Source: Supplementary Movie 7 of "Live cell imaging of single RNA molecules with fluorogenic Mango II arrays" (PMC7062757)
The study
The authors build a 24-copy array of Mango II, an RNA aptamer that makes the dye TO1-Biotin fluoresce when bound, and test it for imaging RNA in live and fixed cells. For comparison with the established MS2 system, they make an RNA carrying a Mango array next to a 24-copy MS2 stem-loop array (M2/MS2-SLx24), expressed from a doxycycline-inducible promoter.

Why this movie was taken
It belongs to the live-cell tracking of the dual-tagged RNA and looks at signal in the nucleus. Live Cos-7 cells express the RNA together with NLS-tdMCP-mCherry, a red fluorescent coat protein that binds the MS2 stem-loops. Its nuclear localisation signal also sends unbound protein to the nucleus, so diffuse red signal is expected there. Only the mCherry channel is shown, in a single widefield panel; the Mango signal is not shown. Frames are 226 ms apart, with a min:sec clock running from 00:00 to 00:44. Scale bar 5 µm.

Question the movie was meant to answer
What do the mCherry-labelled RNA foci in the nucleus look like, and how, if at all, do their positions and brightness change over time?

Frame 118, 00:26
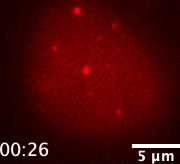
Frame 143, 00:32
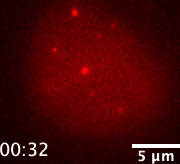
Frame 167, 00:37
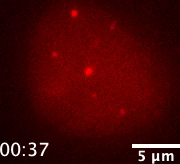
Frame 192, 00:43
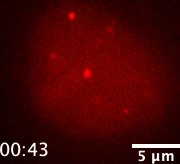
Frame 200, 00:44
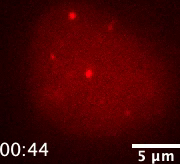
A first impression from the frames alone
The nucleus starts to turn about halfway through the movie, fast, carrying all persistent RNA foci with it. Seen: the direction from the deep focus to the bright edge focus stays at about 8-9 degrees from its reference until roughly 26 s, then swings to about 16 degrees by 44 s. The isolated focus, opposite focus and edge pair turn the same way by roughly 8-11 degrees between start and end. The foci as a group also shift about half a micrometre. Inference: 8 degrees in 18 s is about 25 degrees per minute, which seems fast for nuclear rotation, usually followed over minutes to hours. The late onset suggests a force switched on or a tether was released, for example microtubule motors or actin acting through the LINC complex, a whole-cell contraction, or a response to illumination. It matters for the study because unregistered tracks would count this turning as RNA movement.

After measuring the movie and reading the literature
A nucleus begins to turn partway through filming
In one living cell, the nucleus stays almost still for about 15 to 20 seconds and then turns about 8 degrees and slides a quarter to half a micrometre, carrying its RNA spots with it; whether the nucleus turned inside the cell or the whole cell moved cannot be seen.

Two tests that the wider claim needs could not be run: turning relative to the cytoplasm, and any test of cause. What follows is about one nucleus.

The movie shows a Cos-7 nucleus with two bright RNA foci, several dim ones and a diffuse red background. The first reader said that it starts to turn about halfway through and carries its foci along. That observation holds, in 1 of 1 nucleus here and 1 of 4 nuclei measured in all.

I tracked five persistent foci through 200 frames and fitted a rigid movement to each frame. The angle stays within about a degree for the first 15-20 s, then moves in one direction and ends 7.9 degrees anticlockwise. Removing any one focus leaves 7.3-8.5 degrees. The decisive test does not use those foci: with them masked, the diffuse texture turns 7.8 degrees and the nucleus with its outline 7.1. Known rotations were recovered to within 0.3 degrees. Nuclear area and elongation barely change, so this is body movement, not contraction or loss of focus.

Some measures agree less well. The outline's long axis turned only about 5 degrees, and its centroid shifted 0.24 micrometre against 0.48 from the foci; the crop cuts the outline. Two dim foci also move about 2 pixels on their own, and a slight tilt out of the plane remains possible.

The timing needs softening. A hinge puts the onset at 26.6 s (24.0-28.7) with 28 degrees per minute afterwards, and steady turning from the start is rejected. But smooth acceleration fits equally well, and slow turning is present between 13 and 26 s. "Switched on" or "released" is more than the data say.

Turning within the cell and movement of the whole cell are both open, because specks outside the nucleus are faint and short-lived. In 0 of 3 other nuclei did turning exceed about 0.4 degrees, one of them with a saturated outline. No movie tests motors, LINC links or light dose.

The paper uses this movie to show slow, bright nuclear foci taken as transcription sites and prints its first frame. I found no mention of turning and no motion correction in the passages read. The effect on its diffusion figure is small: about 10% of the displacement here at 0.9 s, dominant only from about 5 s.

Nuclear rotation is known: about 50 degrees per hour in Caco-2 cells, 0.5-1.5 degrees per second in meiotic nuclei. A brief 8-degree burst is a new instance of a known kind. My search did not reach the classic fibroblast work, so I do not claim that the rate is unusual over short intervals.

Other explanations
1. Whole-cell or local cell movement (about 40%): not excluded; extranuclear specks are faint and do not last.
2. Stage or sample rotation (under 5%): stage drift gives translation, not 8 degrees of turning, and the other movies show none; but this crop has no fixed landmark.
3. Independent motion of foci mimicking rotation (under 1%): excluded by masked-texture registration and leave-one-out, although the lower-right and left foci also move on their own by about 2 px.
4. Focus change, bleaching or shape change (under 5% as the main cause): area within 3%, eccentricity 0.57-0.58, fit scale near 1, bleaching about 9% and smooth. A small out-of-plane tilt is not excluded: affine singular values 1.03 and 0.97.
5. Steady turning from the start: rejected (linear RSS 363 against 76).
6. Chance run of a rotational random walk: first-26-s angle change over 9.9 s is 1.3 degrees rms, against 4.6 degrees mean (sd 0.5, overlapping windows) afterwards. A change of behaviour is favoured, but it is a single event.

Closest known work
PMC12387757 (opened at passages), nearest: nuclei of isolated Caco-2 cells rotate with circulating cytoplasm, actomyosin-driven, about 50 deg/hr on average, about 140 deg/hr in one SMIFH2-treated cell. Same: interphase cultured-cell nucleus turning. Different: hours-long averages, against an 18-s, 8-degree burst at about 28 deg/min (1,670 deg/hr). What is left as new is only a short, faster episode beginning after near rest, in one Cos-7 nucleus.
PMC6096571 (opened at passages): mouse meiotic nuclei rotate, 71% of spermatocyte speeds 0.5-1.5 deg/s, by frame-to-frame registration. Same: similar or higher rates, and the method. Different: meiotic cells.
PMC6237597 (opened at passages): Caco-2 nuclear rotation mentioned, no rate in passages read.
PMC5974301 (not opened, abstract only): nuclear re-orientation depends on the perinuclear actin cap.
Recalled, not verified: dynein-driven and actomyosin-driven nuclear rotation in fibroblasts; one attempted open failed.

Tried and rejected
Independent foci as the cause (masked registration and leave-one-out reject it). Steady turning from 0 s (rejected). A sharp onset (not separable from smooth acceleration). Contraction or defocus as main cause (area and aspect constant). Cytoplasmic landmarks in the crop (too faint and brief). The claim that the turning spoils the paper's diffusion figure: at 0.9 s lag the smooth rigid part is 0.0015 of 0.0157 um2 (about 10%), tiny beside the published 0.062 um2/s; it dominates only at long lags (0.048 of 0.082 um2 at 5 s, 0.196 of 0.256 um2 at 10 s; dim-focus tracks used 3-frame averages).

